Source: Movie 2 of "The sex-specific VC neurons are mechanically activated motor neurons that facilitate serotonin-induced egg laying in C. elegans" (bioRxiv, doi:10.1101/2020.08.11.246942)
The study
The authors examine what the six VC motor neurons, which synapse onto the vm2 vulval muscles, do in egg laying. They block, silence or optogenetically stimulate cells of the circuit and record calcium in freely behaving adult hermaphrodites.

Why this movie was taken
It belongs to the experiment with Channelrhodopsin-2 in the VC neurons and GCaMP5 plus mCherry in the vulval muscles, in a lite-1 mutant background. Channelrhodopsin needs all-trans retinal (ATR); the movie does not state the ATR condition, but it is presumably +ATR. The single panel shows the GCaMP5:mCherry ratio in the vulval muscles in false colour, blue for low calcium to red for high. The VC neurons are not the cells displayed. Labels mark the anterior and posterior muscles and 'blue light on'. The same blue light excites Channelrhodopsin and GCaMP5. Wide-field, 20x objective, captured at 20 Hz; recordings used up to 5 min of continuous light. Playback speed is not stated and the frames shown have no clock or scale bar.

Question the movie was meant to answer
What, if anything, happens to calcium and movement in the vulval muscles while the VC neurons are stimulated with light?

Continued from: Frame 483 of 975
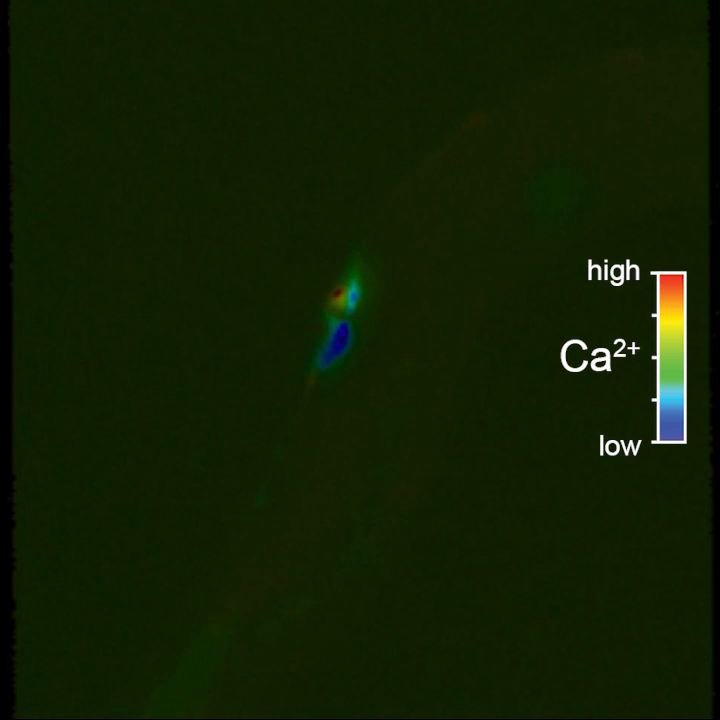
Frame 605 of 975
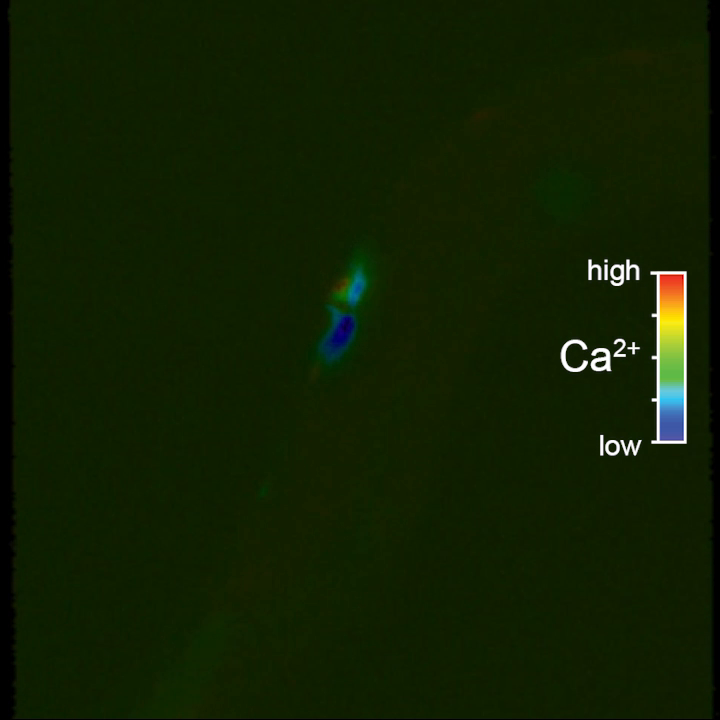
The anterior vulval muscles keep winding down slowly, with no new twitch in either group, so the vulva drifts toward rest without releasing an egg. The small ventral spot beside the opening loses its near-maximal core by about frame 544 and ends at moderately high calcium, and the dorsal lobe cools to a low level. The posterior group remains at the bottom of the scale. Neither group changes length measurably, and the vulva drifts only slightly headward.

The decline had not paused. Over about 4 s it is far slower than GCaMP5 decay, so a little excitation probably persists ventrally, perhaps in vm1, though the ratio is less certain in so faint a spot. Nothing indicates that the light has changed, so continued VC illumination is not sustaining strong activity. VC output may be adapting, muscle excitability may be falling, or a bout may be ending; these frames cannot distinguish them.

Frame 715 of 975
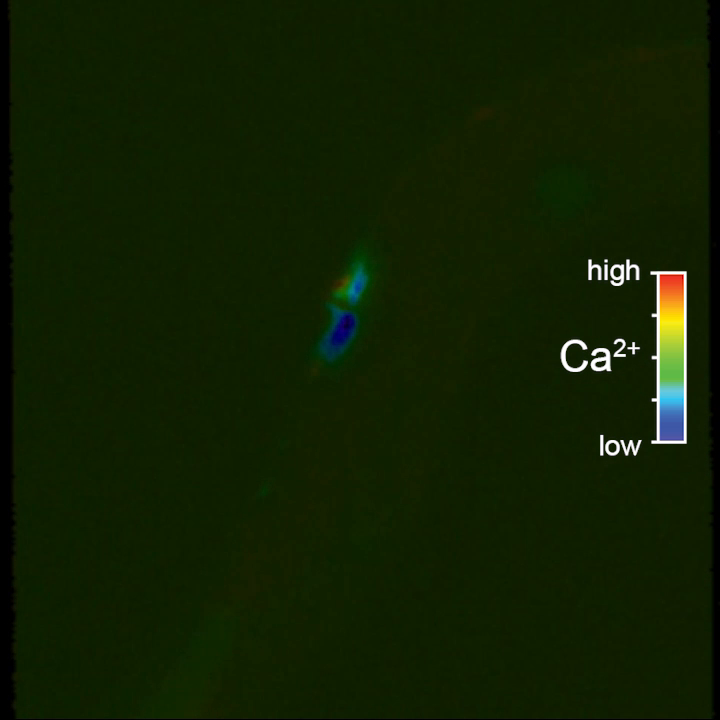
The vulval muscles are mostly quiet, but the anterior group gives one weak, incomplete calcium rise early in the interval. Around frames 611 to 621 both its ventral spot and its dorsal lobe warm slightly within about 0.3 s, then decay over the next second without reaching the top of the scale. The posterior group does not change. After that the anterior group holds only a faint ventral spot and a cool dorsal lobe. Nothing shortens, and no egg appears.

The quick rise and slower decay look like a twitch that failed to grow, so excitatory input is probably still arriving while the muscles respond less. Over the 3.7 s the rest of the signal is nearly flat, much longer than GCaMP5 decay. The lasting spot could be weak tonic calcium, perhaps in vm1, or partly a ratio error at a dim edge, since a smaller, paler rim lay at the same place in the opening picture.

If the light is still on, VC stimulation is not now producing strong twitches. VC output may have adapted or the muscles may have become less excitable. The still posture also means that little changing input linked to body bends would be expected to help trigger them.

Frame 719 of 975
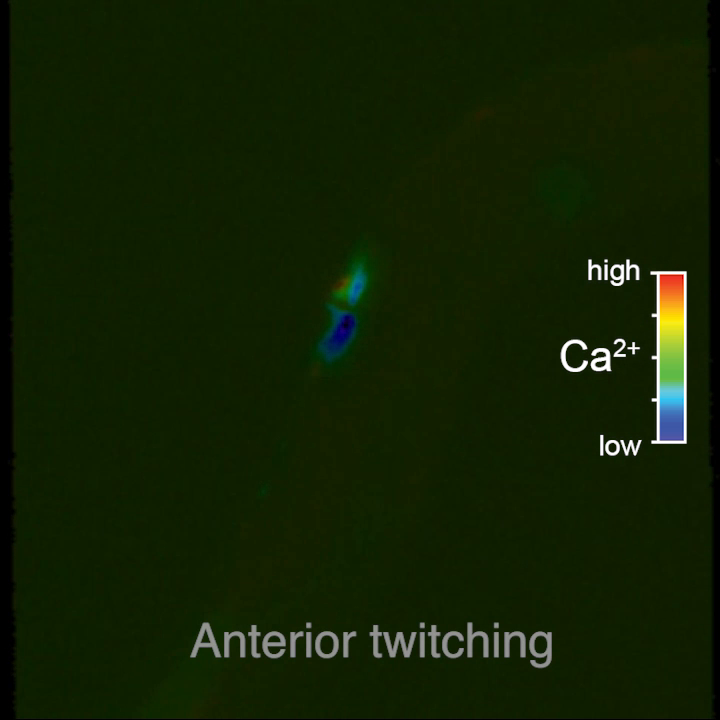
The vulval muscles did not visibly change: the anterior group keeps its faint ventral spot of raised calcium beside the opening and a dorsal lobe at low calcium, while the posterior group stays at the bottom of the scale. Neither group shortens, the vulva does not open, and no egg appears.

The returning "anterior twitching" label is the authors' annotation and may announce an event just ahead, since the anterior muscle shows no rise yet beyond frame-to-frame flicker. About 0.1 s of worm time could also catch only the foot of a calcium rise that GCaMP5 has not yet reported. If a twitch does follow, it would show that the anterior muscles had not lost their excitability during the long quiet stretch. It would also weaken the idea that VC output had simply adapted away, although a spontaneous twitch would remain possible.

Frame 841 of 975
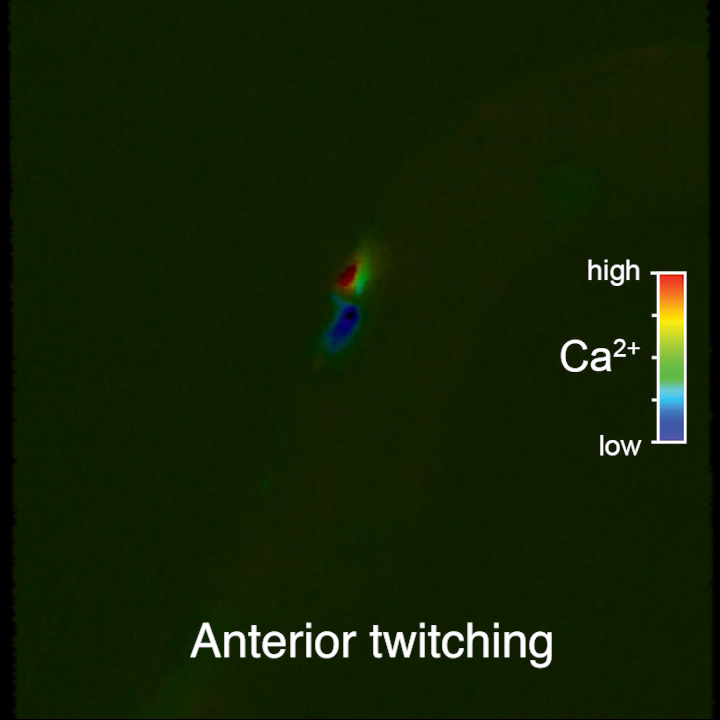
The anterior vulval muscles twitch three times while the posterior group stays at rest, so the long quiet stretch was not a lasting loss of anterior excitability. Anterior calcium peaks near frames 737, 775 and 821, about 1.3 to 1.5 s apart, with clear falls near frames 759, 797 and 837, and a fourth rise is starting at the end. The first peak comes within about 0.6 s, and the third is the largest. The dorsal lobe rises and falls in step, reaching intermediate levels, so the twitch involves the group beyond its ventral edge.

Full falls between peaks are clearer evidence of repeated twitching than the earlier saturated stretch. The new activity arises where the faint spot persisted, which makes that spot more likely to have been real calcium, perhaps in vm1. The two groups keep nearly the same spacing and no egg appears.

VC input probably keeps the anterior muscles near threshold, but it does not recruit the posterior group here. Posture changes little, making a large body bend an unlikely trigger. A spontaneous bout remains possible without a dark control.

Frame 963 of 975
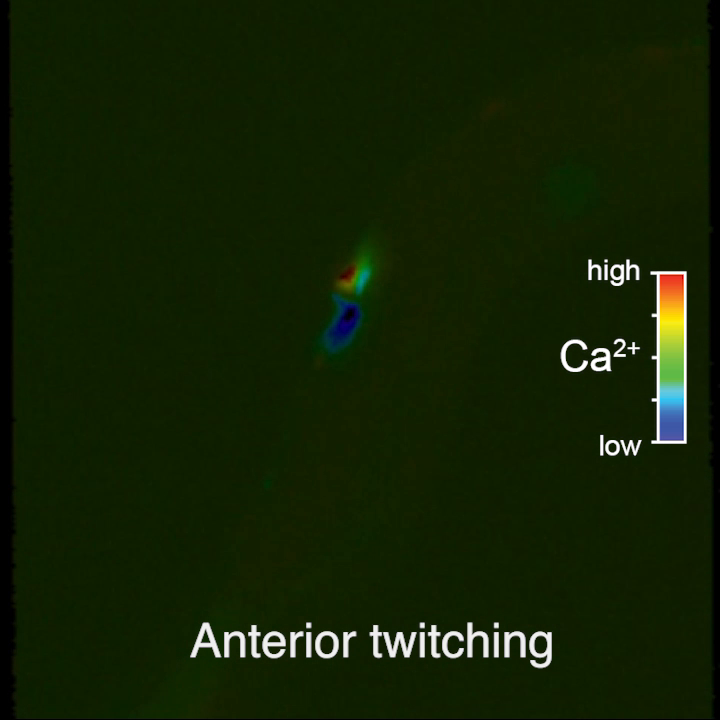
The anterior vulval muscles go through three more twitches while the posterior group stays at rest. Anterior calcium peaks near frames 857, 897 and 951 and falls near frames 877 and 935. The second fall is the deepest, leaving nothing at the top of the scale, and the last twitch is already fading at the end. The dorsal lobe cools and warms in step, so each cycle involves more of the anterior group than the ventral edge. The peaks are about 1.3 and 1.8 s apart, compatible with brief bouts of excitation separated by GCaMP5 decay.

The vulva does not visibly open, the spacing of the two groups hardly changes and no egg emerges. Renewed twitching this late makes lasting VC adaptation a poor explanation for the earlier lull. VC stimulation probably raises muscle excitability without recruiting both groups fully, and egg release may need further drive, for example from HSN. Posture barely changes, so the rhythm does not follow an obvious body bend. Without a dark or no-ATR comparison, this clip cannot exclude spontaneous twitching.

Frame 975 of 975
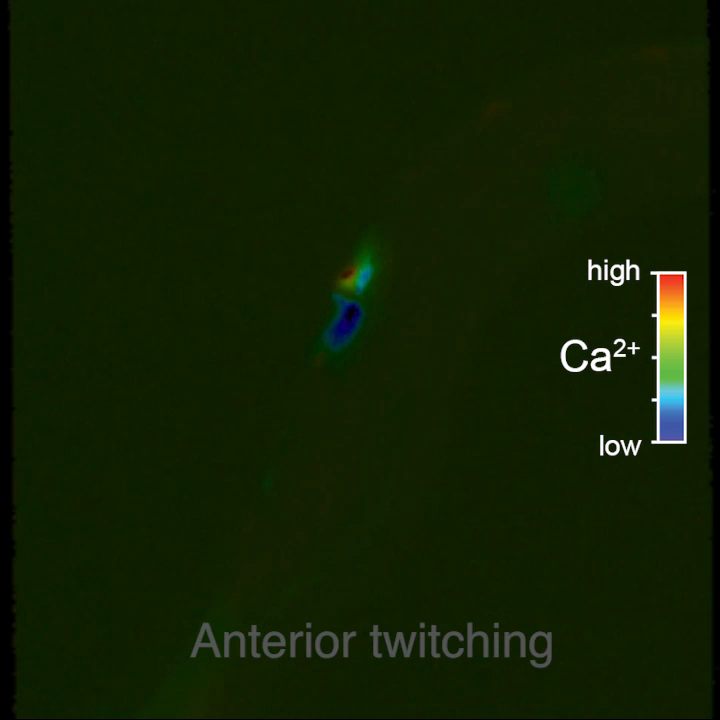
The anterior vulval muscles are easing down from their last twitch while the posterior group stays at rest, and the clip ends without an egg being released. The anterior ventral core drops below the top of the scale and its dorsal lobe cools. This decline over about 0.4 s fits fading excitation and GCaMP5 decay, without showing that the bout is over. The label's fade again says nothing about the light.

Over the whole clip, the muscles twitched repeatedly, mostly on the anterior side. When both groups were active together, the anterior group was hot through much of its depth but the posterior stayed hot mainly ventrally, and the vulva did not visibly open. If the VCs were driven throughout, their output may promote twitching but was not enough here for egg release. Full contraction probably needs stronger, coordinated vm2 recruitment, perhaps with HSN input or other egg-laying signals.

The worm also stayed almost in one place after its first second. From other work, light-driven VCs stop locomotion and do not cause egg laying (PMC5142809), which fits both features. Whether VC stimulation caused these twitches still requires dark or no-ATR controls.

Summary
The vulval muscles lie anterior and posterior to the vulval opening and must contract strongly together to release an egg. From other work, HSN promotes egg laying, and HSN and the VCs synapse onto vm2, which is coupled to vm1 by gap junctions (PMC3601818). The opening (frames 1–77) is one held picture of resting muscles, so about 30 s of worm time follows. Times below run from that point and assume 20 Hz capture; repeating step sizes suggest about 30 movie frames per second of worm time. The anterior group is already rising in the first moving pictures. The posterior group joins at 1.4 s (frames 119–129), while the worm's headward slide stops. Posterior calcium peaks again near frame 211, falls by frame 261 (6 s), twitches near frames 269, 297, 325, 347 and 359 and is low by frame 377 (10 s). The anterior group twitches near frame 411 (11 s), winds down, gives a weak rise near frame 620 (18 s), then twitches six times, near frames 737, 775, 821, 857, 897 and 951 (22–29 s), while the posterior group rests. No egg emerges. VC drive probably keeps the muscles near threshold without producing full contraction.

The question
Partly answered. During light, the muscles show repeated calcium twitches, mostly anterior and for about the first 10 s also posterior. The movement is slight: the spacing of the two groups stays within about 10% of the opening picture and neither clearly shortens. In the paper's tetanus-toxin movie, both groups become uniformly saturated in large transients and are pulled apart by about half during a successful egg release. Here at most about half of the anterior and a quarter of the posterior group reaches the top of the scale, and no opening or egg is seen. The authors' legend says that VC activation induces muscle calcium activity and twitches but not egg laying, and an earlier study also found VC stimulation insufficient for egg laying (PMC5142809). This clip fits that, but cannot show causation alone: light onset and VC activity are not displayed, the ATR condition is unstated, and there is no dark or no-ATR comparison. This is one animal.

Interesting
Anterior bias. The anterior group twitches alone in frames 397–479 and 727–975, beside a quiet posterior group. Local excitability or synaptic drive may differ, and coupling may be weak. The asymmetry is clear here, but its generality is unknown. Score many animals, and compare gap-junction mutants.

Ventral start. Calcium rises first and lasts longest at the ventral edges. The posterior group stays mainly ventral, while the anterior dorsal lobe reaches the top of the scale in frames 97–120 and again later. From other work, twitches are strongest at the ventral tips of vm1, which the VCs do not innervate but VB6 and VA7 do (PMC5142809). VC drive to vm2 could reach vm1 through gap junctions, or the motor neurons could contribute. Test with vm1- and vm2-specific indicators at higher magnification.

Twitching without locomotion. The worm slides headward for about a second, then almost stops, yet the anterior muscles twitch every 1.2–1.8 s late in the clip. Published VC stimulation halts locomotion (PMC5142809), so the stop hints that the VCs are driven, though a spontaneous pause is possible. Twitches are normally phased with body bends; here they continue without visible ones, and the lull from about frame 480 to 725 reverses without an evident light change. Image VC and muscle calcium together in moving and immobilised worms, using a red-shifted opsin with separate indicator excitation.

